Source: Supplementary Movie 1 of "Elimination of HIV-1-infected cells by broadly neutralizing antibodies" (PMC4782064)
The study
The authors incubate HIV-1-infected human T cells with antibodies against the viral envelope protein (Env) and with natural killer (NK) cells, and test whether the antibodies bind the infected cells and engage NK cells against them.

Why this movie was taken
It follows individual cells live, alongside flow cytometry measurements. CEM-NKR cells (a human T cell line) were infected with HIV-1 NL4.3 encoding IRES-GFP, so infected cells are green; uninfected CEM-NKR cells are not. The antibody NIH45-46 (2 µg/ml), which targets the CD4-binding site of Env, and primary human NK cells from blood donors were added. NK cells are unlabelled and smaller than CEM-NKR cells. DAPI (blue) in the medium stains the nucleus of dying cells. Single panel: fluorescence over transmitted light, cells confined in a microwell (100 µm micromesh array). One image every 2 min, printed clock 0 to 120 min. No scale bar in the frames. White and blue arrows were added by the authors.

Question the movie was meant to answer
How do infected and uninfected cells behave over time in the presence of this antibody and NK cells?

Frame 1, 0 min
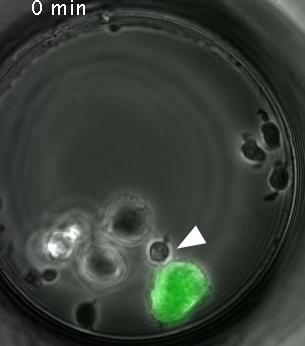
The system is a test of antibody-dependent cellular cytotoxicity, reduced to a few cells in one well. An infected CEM-NKR cell makes Env and carries some of it to its surface, where NIH45-46 can bind the CD4-binding site. The exposed antibody Fc can then engage CD16 on an NK cell. In other work, CD16 engagement drives NK cells to form a synapse and release perforin and granzymes, and antibody-coated targets died anywhere from about 12 min to almost 3 h after contact [PMC8008054]. CEM cells of this type resist direct NK killing, so antibody should be the main link. Uninfected neighbours, which make no Env, serve as an internal control: NIH45-46 bound infected CEM cells far more than bystanders, whose own CD4 covers the epitope on any captured gp120 [PMC6918083].

At the start, one large infected cell is viable by these markers: it is filled with bright GFP, which a large membrane breach would be expected to release, and no nucleus shows DAPI, the more sensitive sign of a small leak. A small, round, unlabelled cell, marked by the authors and probably an NK cell, lies at its edge, touching or nearly so; whether a synapse has formed cannot be told. Larger GFP-negative cells nearby are probably uninfected CEM-NKR cells, though one is highly refractile and its health is uncertain. Other small cells along the well wall, some with short protrusions typical of motile lymphocytes, are probably more NK cells not yet engaged with the infected cell.

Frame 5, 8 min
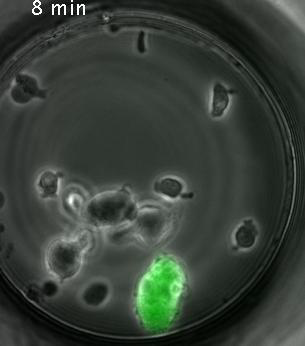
The NK cells are searching the well, and the first encounter has not become a lasting attack. The marked NK cell stays near the infected cell's edge until about 2 min, then crawls away and by 4 min is already roughly 5 µm clear of it (if the well is about 100 µm wide). Its antibody-CD16 engagement was probably too weak or too brief to trigger arrest, or no true contact formed; target-bound NIH45-46 cannot be seen here. A second small cell leaves the wall and crosses toward the uninfected group, trailing a knob that is probably a uropod, the rear of an amoeboid lymphocyte. It covers about 6-7 µm per minute.

The infected cell elongates and changes outline but keeps its GFP, and no nucleus takes up DAPI, so no membrane breach is evident. The GFP-negative cells also remodel actively, extending processes and pressing together. The refractile object noted earlier was probably overlapping cells, since it resolves into a small round body and a larger cell.

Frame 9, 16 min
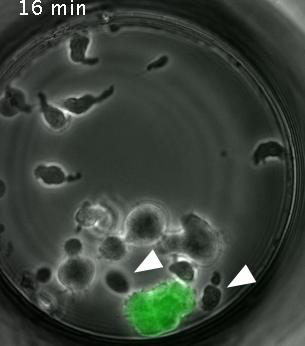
The infected cell now has several likely NK cells at its border, so the first brief encounter is giving way to a second round of contact. By 14 min a smooth, oval small cell (marked by the authors) meets or nearly meets one flank. It travels about 9 µm toward the infected cell between 8 and 14 min (for a 100 µm well), while the facing flank advances only 2-3 µm, so its own slow movement accounts for most of the approach. Between 14 and 16 min two crawling cells, at least one with a clear uropod, come down past the uninfected group. One presses against the infected cell and the other, newly marked, lies close beside it. NIH45-46 bound to Env could now engage CD16 and stop these cells, but convergence over a few minutes could also be chance, and synapses cannot be seen.

Small cells also touch GFP-negative cells, and the NK cell that had approached them apparently moves on, so contact alone is not selective. Duration and outcome must separate the two. The infected cell still retains GFP and no nucleus shows DAPI, so no lysis is evident.

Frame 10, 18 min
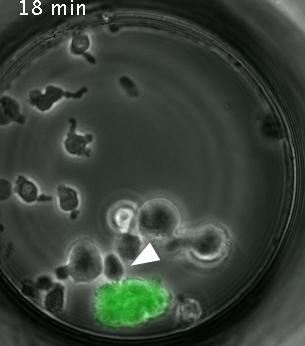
The infected cell is losing some partners and keeping one, as would be expected if only some contacts mature into arrest. The smooth oval cell, probably an NK cell, stays at its border while the infected cell shifts about 10 µm along the well, and is itself displaced about 5 µm (for a 100 µm well). Persistence through that movement is consistent with adhesion, possibly through Env-bound NIH45-46 and CD16. It is weak evidence, though, because the oval cell is also packed against a large uninfected cell, and the crowded group could carry it along.

Of the two crawlers that had converged, the one pressed against the infected cell is no longer distinguishable there; it may have left or slipped beneath it. A pale, granular small cell with a dark knob now lies at the trailing flank. It is probably one of the two, spread or out of focus, but its identity cannot be followed across a 2 min gap.

The uninfected cells rearrange and one rounds up more, while other small cells keep crawling. GFP retention and the absence of DAPI argue against a lytic hit so far.

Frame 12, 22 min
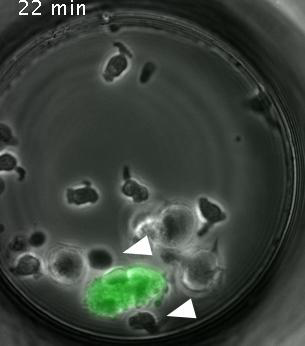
The infected cell now has likely NK cells on two sides, one nearly stationary and one scanning. The smooth oval cell rounds up and stays within about 3 µm of its edge (for a 100 µm well), about the same spacing as at first contact. That is compatible with weak adhesion, but it may simply be lodged beside the neighbouring uninfected cell. A second marked cell, with a trailing uropod, reaches the infected cell's end at 20 min. By 22 min a compact dark cell sits on the flank facing the wall. If it is the same cell, it crawled some 20 µm around its target in 2 min. A small round body, possibly the granular cell seen at 18 min, already lay against the wall roughly 6 µm from this spot at 20 min, so a different cell is at least as likely. Either way, the flank has gained a new visitor rather than a proven long contact.

The infected cell becomes more lobed and creased, with small GFP-containing protrusions near the second contact. These could be early blebs, but normal T-cell ruffling is as likely. GFP retention and absent DAPI still argue against lysis. An uninfected cell briefly stretches into a spindle, so shape change is not specific to infection.

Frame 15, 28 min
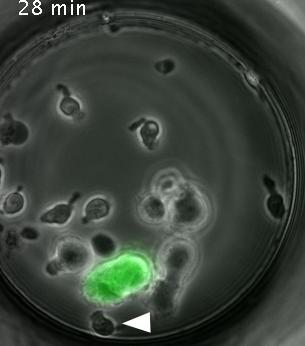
The wall-side NK cell is scanning the infected cell's flank without yet committing to a stable arrest. It slides along the border between cell and wall, rounds up against the target at 26 min, then lies just beyond it at 28 min across a narrow gap. It covers roughly 10-15 µm in 6 min if the well is 100 µm wide. The rounding could be a brief CD16-triggered pause, but the infected cell also draws away from the wall, so either cell may have broken contact.

The smooth oval cell stays put while its gap widens and then nearly closes as the infected cell moves, which supports passive lodging rather than adhesion.

The infected cell loses its creases and small protrusions and becomes a smoother, more compact oval. The possible blebs at 22 min were therefore probably reversible ruffles. It keeps its GFP and no nucleus shows DAPI, so membrane breach is still not evident. Uninfected cells also stretch and round up, one now pressing against the infected cell's end, so these shape changes remain unspecific.

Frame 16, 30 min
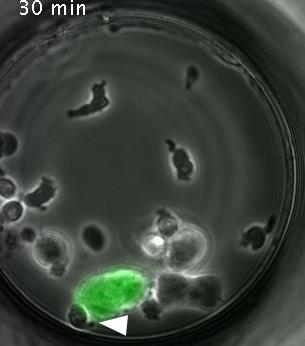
The wall-side NK cell has regained contact with the infected cell, so the separation at 28 min was only a pause in its scanning. Both cells contributed: the NK cell crawls roughly 8 µm along the wall (assuming a 100 µm well) while the infected cell shifts toward it. The NK cell is now rounded, with a closely apposed, curved border against the infected cell's end. This geometry would suit CD16 engagement by Env-bound NIH45-46 and an early synapse, but the nearby wall may also be squeezing them together, and one frame cannot show arrest.

The smooth oval cell moves less than 4 µm as both the infected cell and its uninfected neighbour draw away, leaving a gap of nearly 7 µm. It was therefore neither firmly adherent nor wedged, and is probably a slow-moving cell that the infected cell happened to press against.

A small ragged cell, possibly another NK cell, is exposed at the infected cell's other end as the adjoining uninfected cell or cells spread. The infected cell keeps its GFP and no nucleus shows DAPI, so there is still no sign of lysis.

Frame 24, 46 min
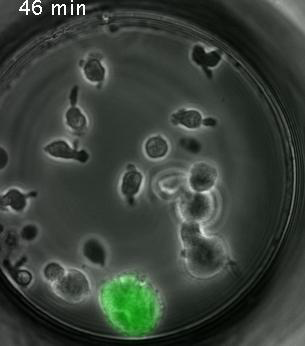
The infected cell has shed its latest NK contact and rounded up, still without evidence of lysis. A narrow gap already separates the wall-side NK cell from it at 32 min, so the close apposition at 30 min was brief and probably not a stable CD16-driven synapse. Another small crawling cell meets or nearly meets the infected cell's opposite side at 40 min but is gone by 42 min, and none clearly touches it at 46 min.

The infected cell extends a small GFP-containing protrusion at 32 min from the end away from that NK cell. By 34 min a round GFP-containing bleb or vesicle about 4 µm across (for a 100 µm well) sits at this tip, and it is gone by 36 min, either retracted or released. The cell bends into two lobes, then becomes round by 40 min, with small surface knobs persisting. This could be delayed injury from earlier contacts, since NK cells can deliver granules and detach, or ordinary cortical remodelling, which its full reversal favours. Retained GFP and absent DAPI favour an intact membrane but do not exclude early apoptosis.

The uninfected group moves away, ending its contact with the infected cell. The smooth oval cell now extends a point, so it can change shape as well as move.

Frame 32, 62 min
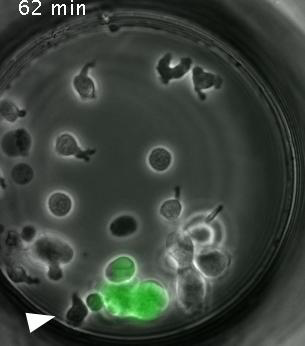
The infected cell has abruptly begun large-scale blebbing, the first strong sign of injury and what a delivered cytotoxic hit would look like. A marked, uropod-bearing NK cell reaches its wall-side flank by 52 min, is still there at 54 min and stands about 3 µm off at 56 min (for a 100 µm well). By 58 min several round GFP-containing blebs, up to about 5 µm across, bud from the flank facing this NK cell, and at 60-62 min it again lies against or right beside them. At 60 min a larger, dimmer bleb, roughly 10 µm across, has swollen from another side, and by 62 min the body is lobed.

Probably perforin and granzymes released after CD16 engagement have activated caspases, and myosin contraction is driving cytoplasm out where membrane detaches from the cortex. The first blebs' position and their appearance about 6 min after contact point to the marked cell. Synapse and granule release are not visible, though, and earlier contacts could have contributed, as could another small cell at 54-56 min near the side where the largest bleb forms.

Retained GFP and absent DAPI indicate injury, probably apoptotic, before membrane rupture. Uninfected cells, also touched by small cells, change shape but show no comparable sudden blebbing.

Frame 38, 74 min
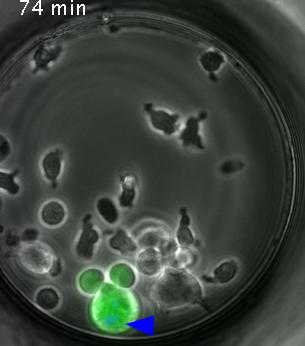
The infected cell has gone from apoptotic-looking injury to loss of membrane integrity: DAPI is absent at 70 min, marks one discrete patch inside it at 72 min and two patches at 74 min. Dye entry thus follows the first blebs by about 14 min. The body rounds up by 64 min while its bulges keep changing, but from 70 min two large spherical blebs stay almost fixed. Cortical contraction may have failed as the cell's energy supply or cytoskeleton collapses, or simply paused.

GFP still fills the body and blebs, so the breach probably passes small DAPI molecules before much GFP protein. The patchy DAPI could reflect a condensed, fragmenting nucleus or incomplete staining.

The marked NK cell remains beside the target through 68 min. A similar cell lies on the opposite side at 70 min, possibly the same one moving on. This order fits antibody-directed killing, though the lethal contact remains unidentified. Uninfected cells, also touched by small cells, reshape but show no DAPI, which supports selectivity in this one well.

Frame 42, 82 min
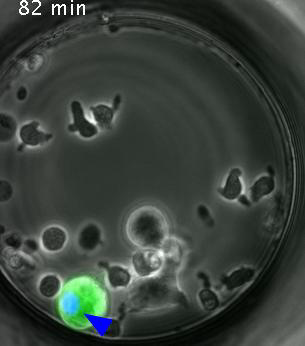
The infected cell remains permeable and more DAPI is reaching its DNA, with signal growing from faint patches into one bright, compact oval by 78-82 min. That consolidation favours gradual staining of an off-centre nucleus over the fragmentation I raised earlier. GFP stays bright in the body, so the leak still passes a small dye far more readily than a roughly 27 kDa protein.

The two large blebs are not fixed, as I had suggested: only one dim remnant is evident at 76 min, and a crumpled, dimmer patch marks the same side at 78-80 min. The cell is nearly spherical by 82 min, yet its body is no larger than at 74 min, about 16 µm across (for a 100 µm well), so passive swelling by returning bleb contents is not supported. The blebs may have burst, been shed, drained back or folded against the body.

Likely NK cells still visit. One lies against the collapsing bleb at 76 min and presses into the flank at 78 min, so it could have disturbed the blebs mechanically; others pass by 80-82 min, but none clearly arrests. These contacts follow the breach, so they cannot have caused it. Uninfected cells reshape, one spreading thin, without DAPI.

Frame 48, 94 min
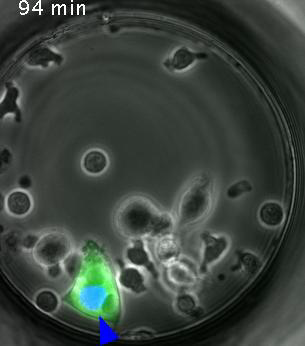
The infected cell is being drawn out of its rounded shape, although dye has already entered it. Within 2 min it goes from a near-sphere to a teardrop with a granular knob, which swings and lengthens through 92 min. The knob rises on the side where the crumpled bleb remnant lay, so it is probably built partly from collapsed bleb membrane. By 94 min the cell is a cone roughly 25 µm long (for a 100 µm well), with a ragged tip and a broad, pointed base. Residual actomyosin and ATP could drive this, but so could neighbours pulling on the sticky remnant: cells touch or nearly touch the knob at several points. The cortical collapse I considered at 74 min is therefore neither confirmed nor excluded.

DAPI still spreads, its signal growing into a broader nuclear patch, while GFP remains bright. Perforin pores may have been partly repaired after admitting dye, so DAPI reports damaged permeability here, not finished lysis. Rounded GFP-poor areas could be vacuoles, swollen organelles or overlapping cells.

Likely NK cells pass close without clear arrest. Uninfected cells reshape too, without DAPI.

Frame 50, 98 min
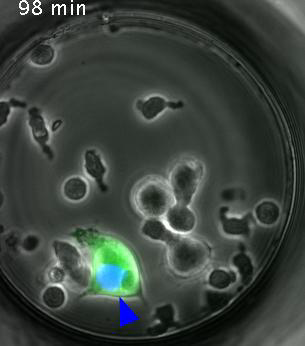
The infected cell is shifting and bending as a connected body, which strengthens the case that some of its cytoskeleton still works despite membrane injury. Its nucleus moves roughly 9 µm away from the wall in 4 min (assuming a 100 µm well). The cone broadens into a dome while its granular tip bends sideways. The base becomes slightly concave between two tapered corners with thin extensions, probably retraction fibres left as the edge pulls away from adhesions. The tip resembles a uropod, but it could be a damaged, collapsed protrusion.

The small cell beside its flank at 94 min is clearly separated by 96 min, and none visibly holds the infected cell at 98 min, so NK pulling is less likely. A GFP-negative neighbour elongates against the other side and could still push it. The GFP-poor areas travel with the nucleus, favouring vacuoles or swollen organelles over overlapping cells.

DAPI shows little further spread and GFP stays bright, consistent with slowed leakage or near-complete nuclear staining. Uninfected cells regroup without DAPI.

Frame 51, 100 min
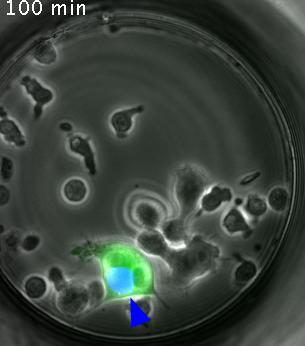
The infected cell still moves as one tensioned, partly anchored body, so membrane damage has not yet ended in collapse. Its nucleus and GFP-poor areas shift together roughly 3-4 µm toward the uninfected group (assuming a 100 µm well), while the ragged tip lags and its neck lengthens. The base stays concave between tapered corners, as membrane does when stretched between adhesions. A thin fibre now projects farther from the corner on the advancing side, so my retraction-fibre reading fits poorly there; it is more probably a filopodium or a tether pulled taut. Residual actomyosin could supply this tension, but passive pulling is possible.

The GFP-negative neighbour along the trailing flank is no longer elongated; a rounded cell lies there, so sustained pushing seems less likely. Uninfected cells now come very close to the other flank and a small cell, probably NK, lies near the base, but both follow the injury. DAPI and GFP are essentially unchanged, and uninfected nuclei remain DAPI-negative.

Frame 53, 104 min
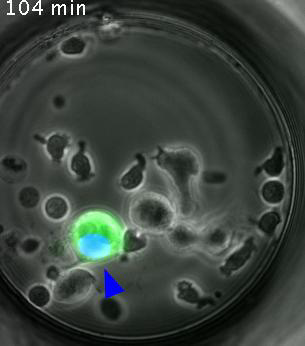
The infected cell has come off at least one of its anchors and recoiled into a near-sphere. It barely moves until 102 min, while its base stays concave and the fibre on the advancing side grows longer and straighter, ending close to a small cell by the wall. That supports a taut tether over a filopodium. By 104 min this fibre is gone, only the opposite corner still tapers, and the nucleus has jumped roughly 12 µm away from the wall (assuming a 100 µm well). Release of stored elastic tension would probably suffice, so active contraction is not required. A wedge-shaped cell, possibly NK, now presses a broad face against the flank and may have pushed.

The ragged tip dims and appears separate from the body, so it was probably a collapsed, perhaps shed, protrusion rather than a uropod. DAPI stays confined to one nucleus and GFP is retained: the membrane is leaky but not burst. Uninfected cells still reshape without DAPI.

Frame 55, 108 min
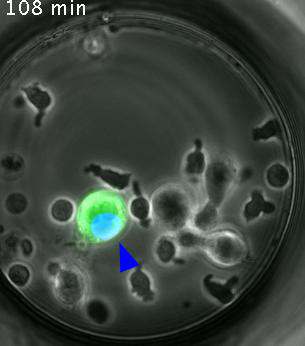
The infected cell has settled into a rounded, leaky state. It loses its tapered corner by 106 min, so its remaining anchor has probably let go, and a small vesicle and thin fibre beside it are likely membrane remnants. The near-sphere drifts another 6 µm or so away from the wall (for a 100 µm well), with its nucleus swinging slightly around inside it. Elastic recoil should finish within seconds, so my explanation at 104 min covers the initial jump but not this continued movement. Passive displacement of a loosened cell seems likelier than crawling, since it shows no leading edge.

The wedge-shaped cell leaves by 106 min, so sustained pushing by it is unlikely. A different uropod-bearing cell, probably NK, meets the flank at 106 min but is separated by a narrow gap at 108 min, while another passes close along the far side. Neither clearly arrests.

DAPI remains nuclear and GFP is retained. Uninfected cells contract or round up without DAPI, keeping membrane damage restricted to the infected cell.

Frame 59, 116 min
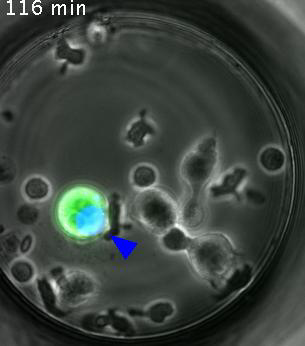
The infected cell now behaves as an inert, leaky sphere that mobile neighbours can push around. It moves about 4 µm away from the uninfected group by 110 min, partly returns by 112 min, then shifts away again by 116 min (for a 100 µm well). Both outward steps coincide with contact by a likely NK cell on the side facing that group. This supports passive displacement, though drift is possible because a nearby round cell also shifts.

The first contact, near the nucleus, lasts under 4 min. A small cell touches the same flank at 114 min, and by 116 min probably the same cell lies flattened along it. CD16 engagement could drive this spreading, but it cannot explain damage already done.

A small DAPI-positive spot appears apart from the main nucleus by 110 min and persists. It may be a nuclear fragment, so my earlier account of DAPI confined to one nucleus needs qualifying. GFP is still retained, and the uninfected cells keep stretching and regrouping without DAPI.

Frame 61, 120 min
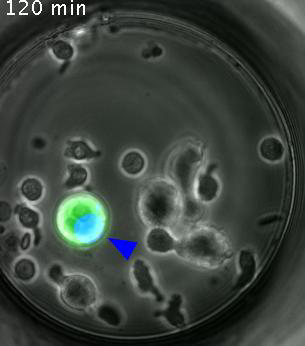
The infected cell ends the movie as a leaky, immobile sphere that NK cells still touch without visibly changing it further. The cell flattened along its flank at 116 min is gone from there by 118 min, when a small round cell with a uropod presses on an adjacent side. If it is the same cell, it crawled around the target, so the spreading I linked to CD16 was brief scanning rather than arrest. By 120 min it has largely separated, and a second likely NK cell has come up behind it.

The infected cell shifts only 2-3 µm (for a 100 µm well). GFP remains bright inside it, and DAPI marks the small separate spot and one nucleus roughly 10 µm across, not strongly shrunken. The cell is therefore permeable but unruptured about 50 min after the first dye entry.

A small round cell, possibly NK, stays against two uninfected cells without DAPI appearing in them, and the other uninfected cells keep reshaping. Damage confined to the Env-expressing cell fits NIH45-46-directed killing, but one target and no antibody-free control cannot prove it.

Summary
Infected CEM-NKR cells make GFP and Env. NIH45-46 can bind surface Env, and its Fc can engage CD16 on NK cells, which in other work triggers release of perforin and granzymes. Here, small motile cells, probably NK cells, searched the well and touched infected and uninfected cells alike. The one infected cell met several of them, mostly briefly (0-2, 14-30 and about 40 min), while keeping its GFP and excluding DAPI. A marked, uropod-bearing cell reached its flank at 52 min and stayed at or near it until about 68 min. Round blebs budded from the flank facing it by 58 min and large blebs followed at 60-62 min, probably reflecting apoptotic contraction after a cytotoxic hit. DAPI entered at 72 min, and nuclear DAPI then strengthened while GFP stayed inside. The blebs collapsed from 76 min. From about 84 to 102 min the leaky cell was drawn into a tensioned cone, then recoiled by 104 min and ended as a passive sphere. Uninfected cells kept changing shape without DAPI. Antibody binding, synapses and granule release were never visible, so that part of the mechanism is inferred.

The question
In the presence of NIH45-46 and NK cells, the infected cell was contacted repeatedly, blebbed (from 58 min), became permeable (72 min) and remained DAPI-positive to 120 min. Uninfected cells in the same well were also touched, but they kept changing shape and stayed DAPI-negative. The movie therefore answers how these cells behaved clearly for this well; 0, 58-62, 74 and 120 min show it best. It answers only partly whether antibody directed the killing. The selectivity fits ADCC, and in other work NIH45-46 bound infected CEM cells far more than bystanders [PMC6918083]. But there is one infected cell, no antibody-free or NK-free control, and HIV itself can injure T cells. The lethal contact cannot be proved, and NK identity rests on size and motility.

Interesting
First, blebbing began about 6 min after the marked cell arrived, on the side facing it, but after several earlier contacts. That cell may have delivered the hit, or sublethal hits may have added up. Confidence is low: 2 min sampling can miss encounters, and another small cell lay near the site of the largest bleb. In other work antibody-coated targets died from about 12 min to almost 3 h after contact [PMC8008054], so either fits. Faster imaging with labelled NK cells, a degranulation marker such as CD107a and a target calcium or caspase reporter would tell.

Second, bright GFP stayed in the cell for about 48 min after DAPI entry. The observation is firm, though display saturation could hide a modest loss; the likely meaning is a small or partly resealed leak. Adding dyes of different sizes, including one given late, and blocking calcium-dependent repair would separate these. It also warns that GFP loss may under-report death in similar assays.

Third, the leaky cell stretched, anchored and recoiled, with a ragged tip arising where a bleb had collapsed. The shape change is clear, but whether it was active is uncertain: residual actomyosin or pulling on sticky bleb remnants and tethers could explain it. F-actin and ATP reporters, with myosin inhibition after DAPI entry, would distinguish them.

